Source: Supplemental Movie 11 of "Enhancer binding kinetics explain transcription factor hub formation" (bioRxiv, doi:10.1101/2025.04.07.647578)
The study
The authors use lattice light-sheet imaging of living blastoderm-stage Drosophila embryos to follow local accumulations ("hubs") of the transcription factor Dorsal, and ask how enhancer sequence relates to Dorsal signal at a reporter gene.

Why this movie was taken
It compares two MS2 reporters in nuclear cycle 14, imaged on the ventral surface. Left: snaDE, the minimal distal enhancer of snail. Right: snaDE+1zld, the same enhancer with one added binding site for another transcription factor, Zelda. Each panel is a 3D rendering of a single nucleus. Gray is endogenously tagged Dorsal-mNeonGreen; brighter means more Dorsal. The coloured circle marks the reporter's transcription site, located from MCP-mCherry bound to MS2 RNA; that channel is not displayed. The circle is not present in every frame. Signal outside the nucleus was set to zero; contrast limits are the same in both panels. Volumes were taken about 9.56 s apart; the printed clock runs from 1.12 to 34.07 min. Scale bars 2 µm.

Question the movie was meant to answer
How is Dorsal distributed in the nucleus and at the circled site over time, and does this differ between the two reporters?

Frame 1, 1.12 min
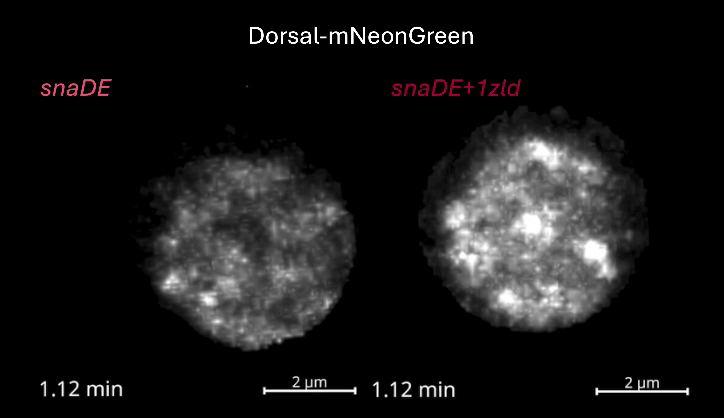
Each nucleus here belongs to the ventral blastoderm, where Toll signalling triggers destruction of Cactus and frees Dorsal, an NF-κB-family activator, to enter nuclei. From other work, high nuclear Dorsal, together with Twist, switches on *snail* in the future mesoderm, while Zelda, a pioneer factor, opens chromatin and helps Dorsal occupy many of its enhancers [PMC4617966]. Single Bicoid and Zelda molecules stay bound in this embryo only for seconds [PMC6307861], and Dorsal is probably similar, so a hub is best read as a local enrichment with molecules exchanging through it. The experiment asks whether one extra Zelda site in the *snail* distal enhancer changes how much Dorsal gathers at the reporter, and when.

At 1.12 min, Dorsal is already inside both nuclei and unevenly spread, with depleted patches between enriched ones. The snaDE nucleus holds mostly fine, dim clusters, with a few stronger ones near one edge. The snaDE+1zld nucleus holds more Dorsal overall and several bright accumulations, some more than half a micrometre across, both at its edge and inside. One reporter locus is unlikely to reshape Dorsal across a whole nucleus, so this difference more probably reflects dorsoventral position, timing or embryo-to-embryo variation. Neither nucleus has a circled transcription site yet, so none of these hubs can be assigned to the reporter.

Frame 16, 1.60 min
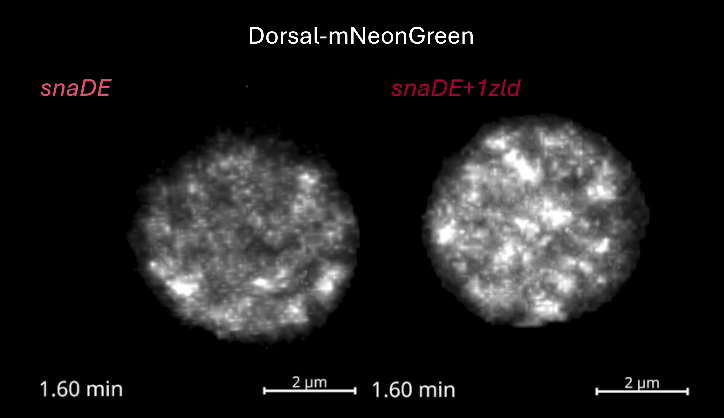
Dorsal is redistributing within both nuclei in tens of seconds, while some enriched regions last longer than the seconds-long binding measured for single molecules of related factors. In the snaDE+1zld nucleus, a strong central accumulation and one near the edge can be followed through about 20 s. By 1.60 min they have given way to smaller patches spread more evenly, with Dorsal still high overall. In the snaDE nucleus, enrichment persists along one edge, and by 1.60 min stronger clusters stand out there and at other peripheral sites, so large accumulations are not unique to the extra-Zelda nucleus.

Probably molecules keep exchanging through clusters of binding sites while the chromatin beneath them moves. Rotation of the nucleus could also carry hubs to new positions, so a hub that seems to vanish need not have dissolved. Average Dorsal rises in both nuclei, by roughly 20% in snaDE and 10% in snaDE+1zld, which fits continuing import early in cycle 14, although half a minute is too short to establish a trend. Neither reporter site is circled yet, so these changes describe Dorsal nucleus-wide, not at the enhancers.

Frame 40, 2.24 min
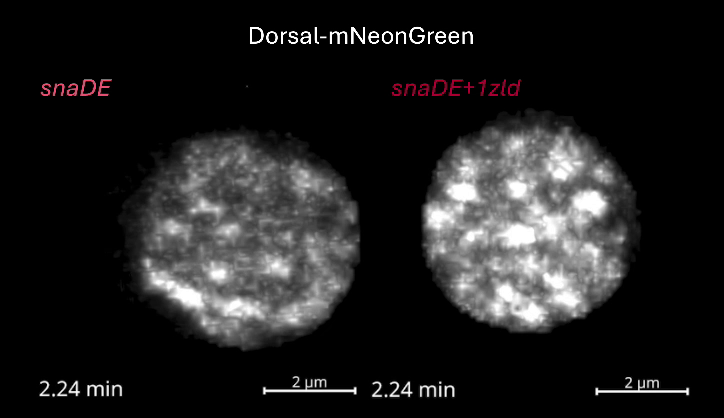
Dorsal in the snaDE+1zld nucleus has gathered into about ten dense accumulations, many half a micrometre or more across, with dimmer nucleoplasm between them. The more even pattern at 1.60 min was therefore temporary. An accumulation near the centre can be followed from about 1.76 min, and one at the edge stays strong until about 2.08 min before weakening. Since single molecules probably bind for only seconds, such hubs are likely kept up by rebinding at clustered sites, perhaps on chromatin still reorganising after mitosis. Their brightest parts reach the display limit, so their true Dorsal content cannot be compared.

The snaDE nucleus keeps weaker, shifting clusters, then shows a band of Dorsal along one edge at 2.24 min, too brief so far to call a lasting domain. Its average Dorsal dips at 1.76 min but recovers, and by 2.24 min both nuclei average about a quarter more Dorsal than at 1.12 min. The snaDE nucleus also covers about a quarter more area, so the gain is not simply from shrinking, and net import probably continues while the nucleus swells. Neither reporter site is circled, so whether either enhancer has a hub before detectable transcription remains unknown.

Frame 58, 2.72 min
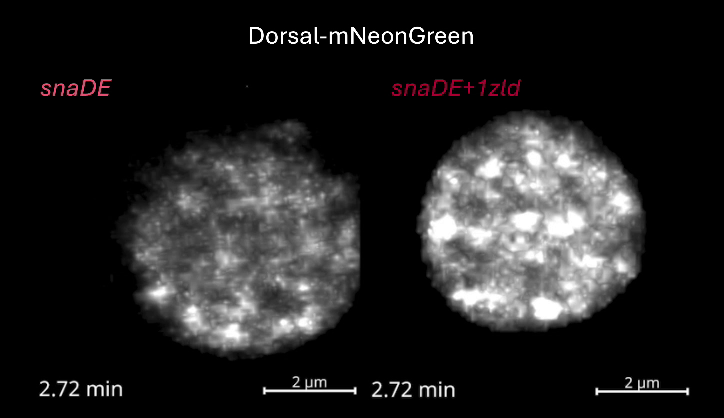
Dorsal in the snaDE+1zld nucleus now shows two timescales: some enriched regions last while others turn over within tens of seconds. The central accumulation has remained recognisable for nearly a minute since 1.76 min, and a second beside it strengthens by 2.40 min and is still there at 2.72 min. Dorsal also stays concentrated along one stretch of the nuclear edge. In contrast, a large accumulation near the centre at 2.40 and 2.56 min has given way to smaller spots by 2.72 min. Probably the lasting regions are chromatin rich in accessible Dorsal sites, where departing molecules are quickly replaced, though chromatin motion could also explain losses.

In the snaDE nucleus, the edge band broke into separate clusters by 2.40 min, so it was not a lasting continuous domain. Dorsal still favours that side, perhaps reflecting chromatin organisation there, while the interior stays dim. With neither reporter circled, these hubs cannot be linked to either enhancer.

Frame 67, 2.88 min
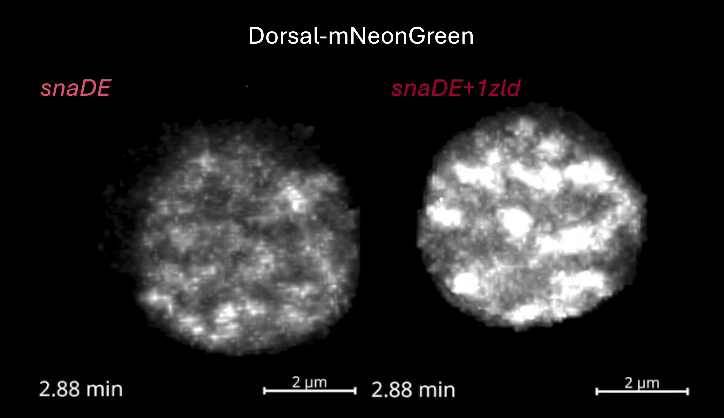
Dorsal in the snaDE+1zld nucleus concentrates into fewer, broader domains within about 10 s. Three elongated accumulations, each close to a micrometre long, now lie where smaller separate spots were at 2.72 min, and the hub beside the centre has become a longer band. The central hub and the one at the nuclear edge remain recognisable, extending their lifetimes, which still fits rebinding at chromatin rich in Dorsal sites. Neighbouring hubs may have coalesced, but a modest Dorsal gain could also push the gaps between them to the display limit. Because several domains lengthen in roughly the same direction, nuclear or chromatin motion during volume capture may contribute.

The snaDE nucleus moves the other way: its edge clusters weaken, though that side stays enriched, and a modest cluster appears near the opposite edge. These shifts are within its earlier fluctuations. With neither reporter circled, the contrast remains nucleus-wide, not evidence about the added Zelda site.

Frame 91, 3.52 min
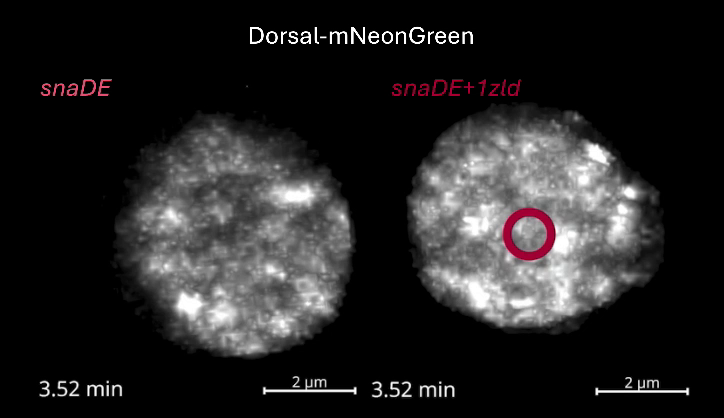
The snaDE+1zld reporter has begun transcribing detectably: its site is first circled at 3.20 min, while snaDE remains uncircled through 3.52 min. MCP must bind enough nascent MS2 RNA to be seen, so initiation came somewhat earlier. In other work, one added Zelda site made nuclei carrying a shortened form of this *snail* enhancer switch on earlier, half of them by about 13 rather than 18 min [PMC6281682], so the order here is as expected. It is weak evidence, though, because a different snaDE nucleus in this study (Movie 10) is first circled at 2.40 min.

Dorsal is concentrated inside the circle at 3.20 min, almost where the central hub lay at 3.04 min. That hub, which I could not previously assign to a gene, may therefore have been at or near the reporter before RNA was detected, although overlap in depth could mislead. Dorsal becomes patchier there by 3.36 min, while still high, and falls to the nuclear average by 3.52 min, after the locus shifts about 0.3 µm, with a bright cluster just outside. A strong hub therefore need not accompany every moment of detectable transcription. Broad hubs also fade across this nucleus by then, so the loss is not specific to the site. The snaDE nucleus keeps forming and losing clusters, ending with two strong ones.

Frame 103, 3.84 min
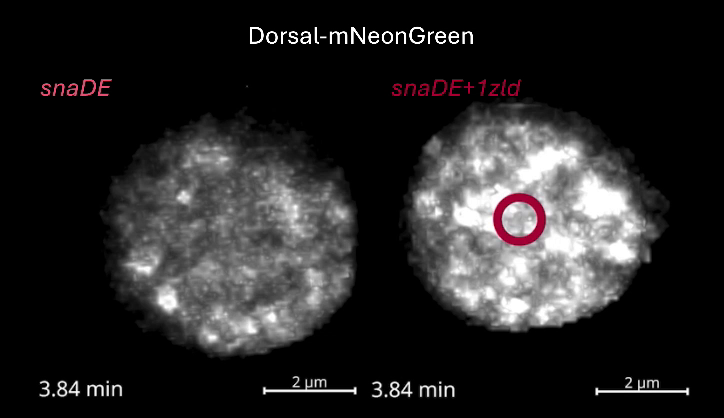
The snaDE+1zld reporter remains transcriptionally active while the strongest Dorsal accumulations form beside it rather than on it. Its site is still circled at 3.84 min, about 40 s after first detection. Dorsal inside the circle stays near the nuclear average at 3.68 min and is clearly higher by 3.84 min, but without a compact hub, while dense accumulations flank it on two sides. Nascent RNA stays on the gene while polymerases already loaded finish elongating, so this signal can outlast the Dorsal binding that triggered it. Brief visits by Dorsal from a neighbouring hub are also possible, but overlap in depth makes the distances uncertain.

Broad hubs elsewhere in this nucleus recover within about 10 s and remain strong at 3.84 min, so the fading at 3.52 min was temporary. The site shares in this recovery about 10 s later, its Dorsal rising by about a third from 3.52 to 3.84 min against about 15% for the nuclear interior. Much of the rise could be spillover from the flanking hubs.

The snaDE nucleus loses one of its two strong clusters by 3.68 min, while the other persists near the edge. Its interior stays dim and its reporter is still uncircled.

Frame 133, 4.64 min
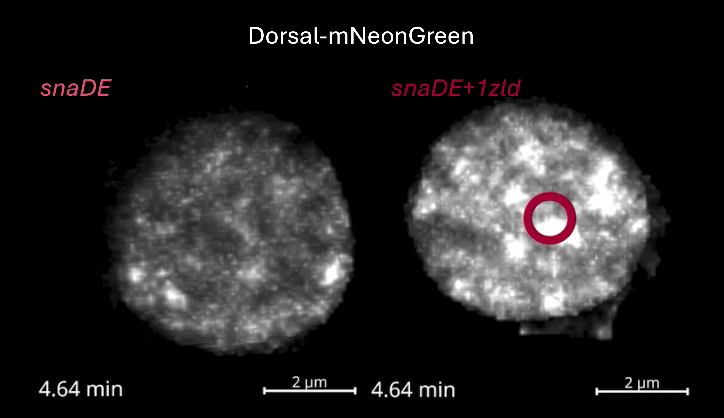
Dorsal concentrates at the active snaDE+1zld reporter again, after a period in which the strongest hubs only flanked it. The site stays circled, so nascent RNA has been detectable for almost a minute and a half. Dorsal inside the circle is low at 4.16 and 4.32 min, gathers on one side at 4.48 min, and forms a dense accumulation by 4.64 min. This supports intermittent Dorsal visits during continuous detectable transcription. Renewed binding could load more polymerases, but no RNA level is shown to test that.

In the last 10 s the locus also shifts about half a micrometre, toward a cluster that lay beside it. Chromatin motion or nuclear rotation may therefore have brought gene and hub together, rather than a hub assembling there. Broad hubs elsewhere fade by 4.48 min and only partly recover, so the gain at the site exceeds the nucleus-wide change.

In the snaDE nucleus, Dorsal spreads more diffusely by 4.16 min, then forms clusters near opposite edges; its reporter remains uncircled.

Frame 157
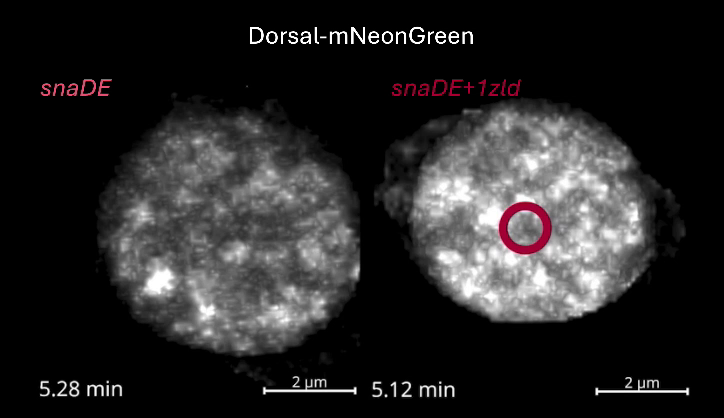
The hub at the active snaDE+1zld reporter lasts only briefly: Dorsal leaves the site within about 30 s while nascent RNA stays detectable. At 4.80 min the dense accumulation is mostly just outside the circle, with the locus almost unmoved, so here the hub shifted or lost Dorsal rather than the gene leaving it. Dorsal inside is moderate at 4.96 min, after the locus moves nearly half a micrometre, and low by 5.12 min, with strong clusters again bordering it. This fits short Dorsal visits, with RNA persisting on the gene between them. Large hubs elsewhere also break into smaller patches by 5.12 min, so that final drop is not specific to the site. This panel then holds its 5.12 min volume, so it says nothing about 5.28 min.

In the snaDE nucleus, Dorsal brightens modestly and clusters along the periphery. One cluster fades at 5.12 min, and a strong one appears in the same region at 5.28 min, perhaps on chromatin that Dorsal repeatedly occupies. Its reporter remains uncircled.

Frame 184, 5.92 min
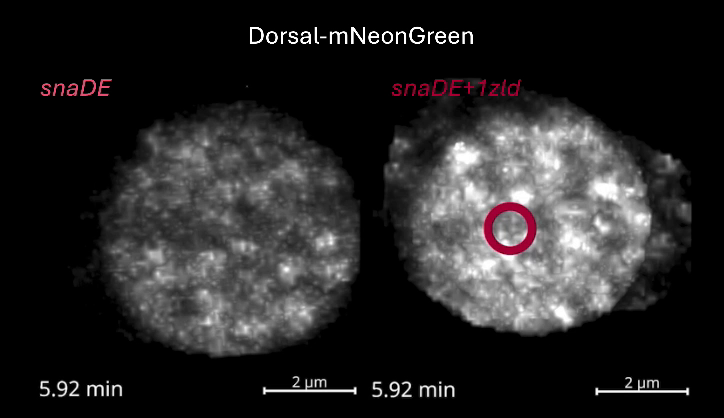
Dorsal visits the active snaDE+1zld reporter again, and again only briefly, while nascent RNA remains detectable throughout. A dense accumulation fills much of the circle at 5.28 min, although the locus has barely moved since 5.12 min, so Dorsal probably gathered there or a neighbouring cluster drifted in. By 5.44 min the locus has shifted about half a micrometre, leaving bright Dorsal just outside, close to where the hub had been. That fits gene and hub separating by chromatin motion, although nuclear rotation or Dorsal turnover could also contribute. Dorsal at the site then stays moderate and patchy through 5.92 min, while a strong cluster borders it at 5.76 min and shrinks. The repeated visits suggest the gene stays near Dorsal-rich chromatin without holding a hub continuously.

In the snaDE nucleus, the strong peripheral cluster weakens over about 30 s and is lost by 5.92 min, leaving modest scattered clusters. Its reporter remains uncircled, so this turnover cannot be tied to the enhancer.

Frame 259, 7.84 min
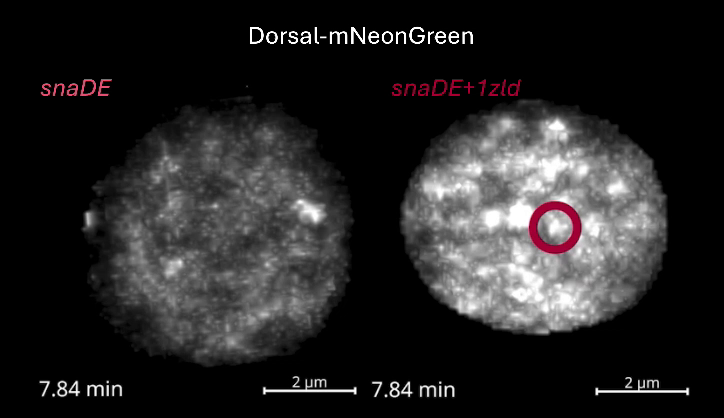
Dorsal engages the active snaDE+1zld reporter again, this time for longer, probably through a neighbouring hub that meets the gene and then parts from it. The locus stays circled while Dorsal inside is moderate through 6.88 min. A strong cluster borders it at 6.56 min and touches the circle's rim by 6.88 min. Dense Dorsal then occupies part of the circle in every volume from 7.04 to 7.52 min, about 30 s, when many hubs elsewhere are weaker by the end, so this is more than a nucleus-wide rise. At 7.68 min the locus shifts about 0.3 µm and the Dorsal inside spreads into a broad patch. By 7.84 min a smaller cluster remains inside and a very bright hub lies just outside, near the gene's former position. That fits relative chromatin motion, but because no compact hub stood there at 7.68 min, dispersal and re-formation, nuclear rotation and overlap in depth remain alternatives.

In the snaDE nucleus, Dorsal becomes more diffuse by 6.88 min, then one compact cluster near the edge lasts from 7.04 to 7.68 min. It is replaced by one on the opposite side at 7.84 min. This reporter is still uncircled, over four minutes after snaDE+1zld was first detected, which fits delayed activation without extra Zelda but remains a single-nucleus comparison.

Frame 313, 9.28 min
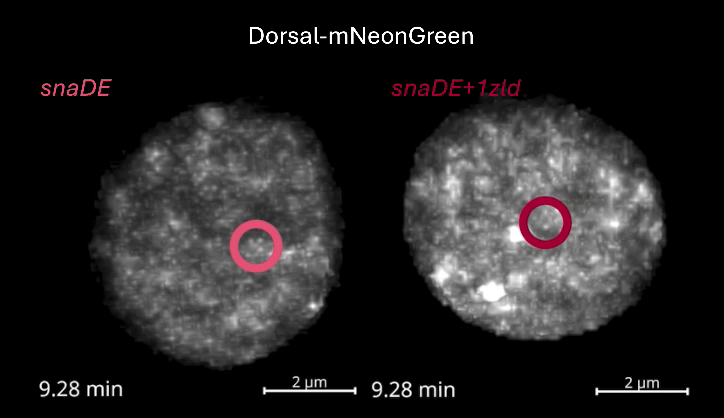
The snaDE reporter now begins transcribing detectably, with its site first circled at 8.80 min, roughly five and a half minutes after snaDE+1zld, and it too is first seen in dense Dorsal. A bright band crosses the circle at 8.80 min, with Dorsal about 1.6 times that typical of the nucleus, and no other area of that size there is brighter. No such band was present at 8.64 min, so Dorsal gathered within about 10 s or moved in from another depth. It is brief: only a spot at the rim remains at 8.96 min, Dorsal is near average at 9.12 min, and small spots lie inside at 9.28 min. The nucleus's strongest cluster, at 8.32 and 8.48 min, lay well away and had gone. Dorsal may have arrived with activation, but any earlier visits are hidden because the gene could not yet be located.

The snaDE+1zld locus moves about half a micrometre toward a neighbouring cluster between 8.16 and 8.32 min, and a dense hub then covers it. Gene and hub stay together through 8.64 min despite two shifts of about 0.2 µm, which fits a real association. By 8.80 min Dorsal remains only along one side after a similarly small shift, so hub dispersal or drift is likelier than the gene leaving. Dorsal inside is low by 9.28 min, with a bright cluster at the rim and RNA still detectable.

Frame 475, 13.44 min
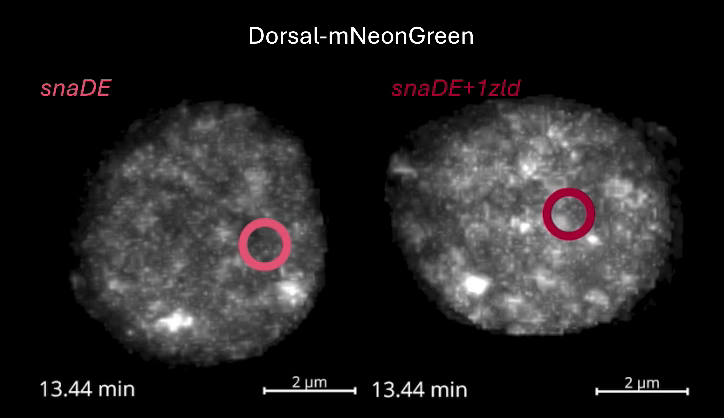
Dorsal keeps visiting the active snaDE+1zld gene, but the visits are shorter and separated by low to moderate Dorsal. The rim hub of 9.28 min reaches into the circle at 9.44 min. The gene then moves about 0.3 and 0.6 µm in successive volumes, leaving that hub about a micrometre away by 9.92 min. The hub is still bright at 10.56 min and gone by 11.36 min, so gene and hub parted before the hub dispersed. Small bright patches appear inside the circle at 11.52 and 11.84 min. At 12.32 min a dense accumulation fills about half of it, with Dorsal about 1.6 times the nuclear average, and by 12.48 min only a trace is left at the rim. The gene shifts 0.2–0.3 µm both before and after, so motion may have brought them together and apart. Elongating RNA can bridge the gaps between such visits of about 10 s.

One hub near this nucleus's edge recurs in nearly the same place throughout, while most others fade. Dorsal probably keeps rebinding at a particularly site-rich region there, away from the reporter.

Dorsal stays mostly near average at the snaDE site, with a modest patch at 12.48 min, while the gene shifts almost a micrometre between 12.00 and 12.80 min. Two strong hubs occupy that nucleus's periphery at 13.44 min, neither on the gene.

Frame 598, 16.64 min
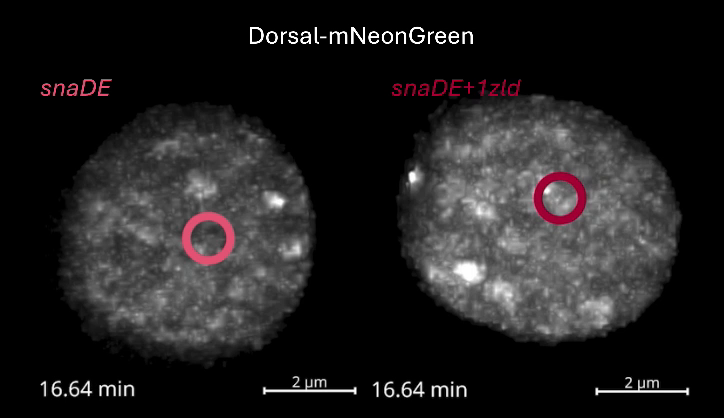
Both reporters keep transcribing without a strong Dorsal hub on either gene, so the dense visit at 12.32 min is not repeated here. At the snaDE+1zld site, Dorsal stays low to moderate through 16.16 min, rises diffusely at 16.32 min, and shows a small bright spot at the circle's inner rim at 16.64 min. That could be a brief visit or a glancing overlap in depth. At snaDE, Dorsal inside the circle is limited to small, faint to moderate spots, even as the locus moves about 0.8 µm toward the nuclear interior between 16.00 and 16.64 min.

Hub stability differs by location rather than by reporter. The recurrent hub near the snaDE+1zld nucleus's edge is recognisable in every volume, weakening around 15.52 and 16.32 min and then recovering, so Dorsal is probably rebinding at a persistent, site-rich region. In the snaDE nucleus, both strong peripheral hubs are gone within 30 s. Dorsal gathers again along one of those sides between 14.56 and 16.00 min, then two hubs stand out elsewhere on the periphery by 16.64 min, so chromatin motion or rotation may contribute.

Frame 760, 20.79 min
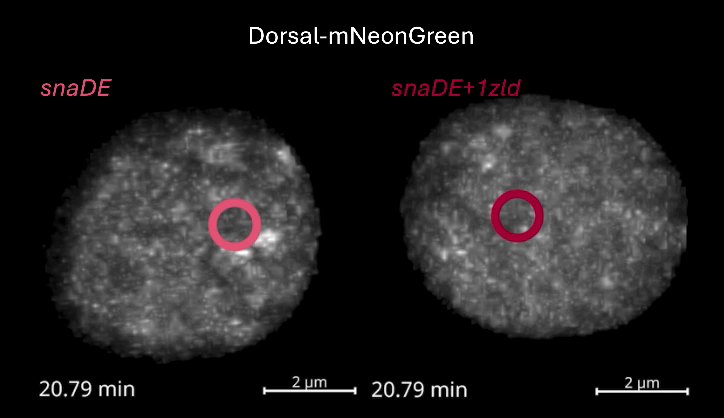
Dorsal's longest-lived hub in the snaDE+1zld nucleus flickers off and on, so occupancy at that region near the edge is not continuous. It is nearly lost at 17.43 and 17.75 min, back between them and by 17.92 min, and dense through 20.15 min. It is recognisable at 20.63 min, but only small spots remain near its place 10 s later. Dorsal is then more evenly spread, so molecules probably returned to the nucleoplasm or weaker sites. Nuclear rotation could contribute, because the hub has also drifted along the edge by more than half a micrometre since about 16 min. The active reporter has mostly low Dorsal, apart from brief spots and a bright patch at one side of the circle at 19.52 min that is gone 10 s later.

The snaDE gene gains Dorsal-rich neighbours and weak patches of its own. A strong hub far from it at 18.72 min is gone by 19.36 min. Modest patches lie inside the circle at 20.00 and 20.47 min. Clusters beside it at 20.15 min border it by 20.63 min and still do at 20.79 min, after gene and clusters shift in a similar direction, which suggests shared nuclear or chromatin motion. By then Dorsal inside is low, so proximity alone is not engagement.

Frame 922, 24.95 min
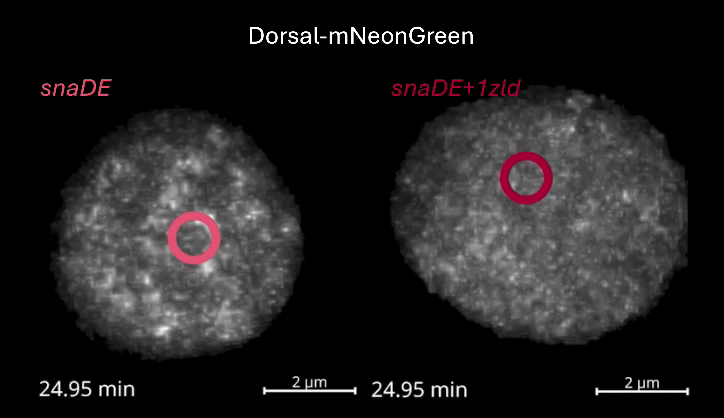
Dorsal makes a clear visit to the active snaDE gene, the strongest there since it was first detected. Dorsal fills much of the circle at 23.19 min, about 1.6 times the level typical of that nucleus, as the gene shifts about half a micrometre. It is weaker and one-sided at 23.35 and 23.51 min, after further shifts of 0.2–0.4 µm. Motion may thus have brought gene and Dorsal-rich chromatin together, and the visit shows that this enhancer does not need the extra Zelda site to meet a hub. Earlier, the bordering clusters persist at 20.95 min and leave a small patch inside at 21.11 min, and none borders the gene by 21.59 min. By 24.95 min Dorsal gathers into many clusters across that nucleus, some bordering the gene, so that later gain is not specific to the reporter.

Dorsal also rebuilds the persistent hub near the snaDE+1zld nucleus's edge. It is back by 21.43 min, weak at 22.07, dense from 22.87 to 23.35, spread out at 23.51, compact again at 24.15 and lost by 24.95 min. Repeated assembly at one place probably means the underlying chromatin keeps its cluster of Dorsal sites while occupancy fluctuates, though movement through depth could contribute. The active reporter lies well away from it with little Dorsal inside. A small bright cluster touches the circle's rim at 24.15 min but is gone by 24.95, after the locus shifts about 0.6 µm.

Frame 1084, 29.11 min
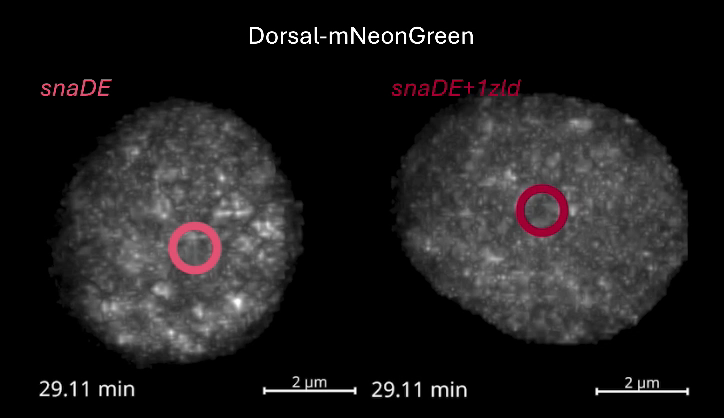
Both reporters remain active through late sampling of cycle 14, while the strongest Dorsal hubs form away from the two genes. In the snaDE+1zld nucleus, Dorsal gathers again near the edge, in about the region of the persistent hub, from 25.43 to 27.35 min with gaps, then is nearly lost by 28.31 min. This fits fluctuating occupancy of the same site-rich chromatin, although the enriched patch drifts. Dorsal inside the circle stays low, even as the gene moves about 0.8 µm toward the nuclear centre by 29.11 min.

At snaDE, modest patches appear inside the circle at 25.43 and 25.75 min and small bright spots at 27.67 and 28.47 min, then give way to weak, diffuse Dorsal by 29.11, perhaps brief binding or overlap in depth. A strong distant hub at 25.59 min does not persist in place, while Dorsal repeatedly gathers along one side from 27.03 min. The snaDE nucleus is now the more clustered. At the start the two were about equally clustered relative to their own average, the snaDE+1zld hubs being brighter because that nucleus held more Dorsal. Its clustering has since fallen further as its Dorsal dimmed, so hub abundance here follows nucleus-wide state rather than the added Zelda site.

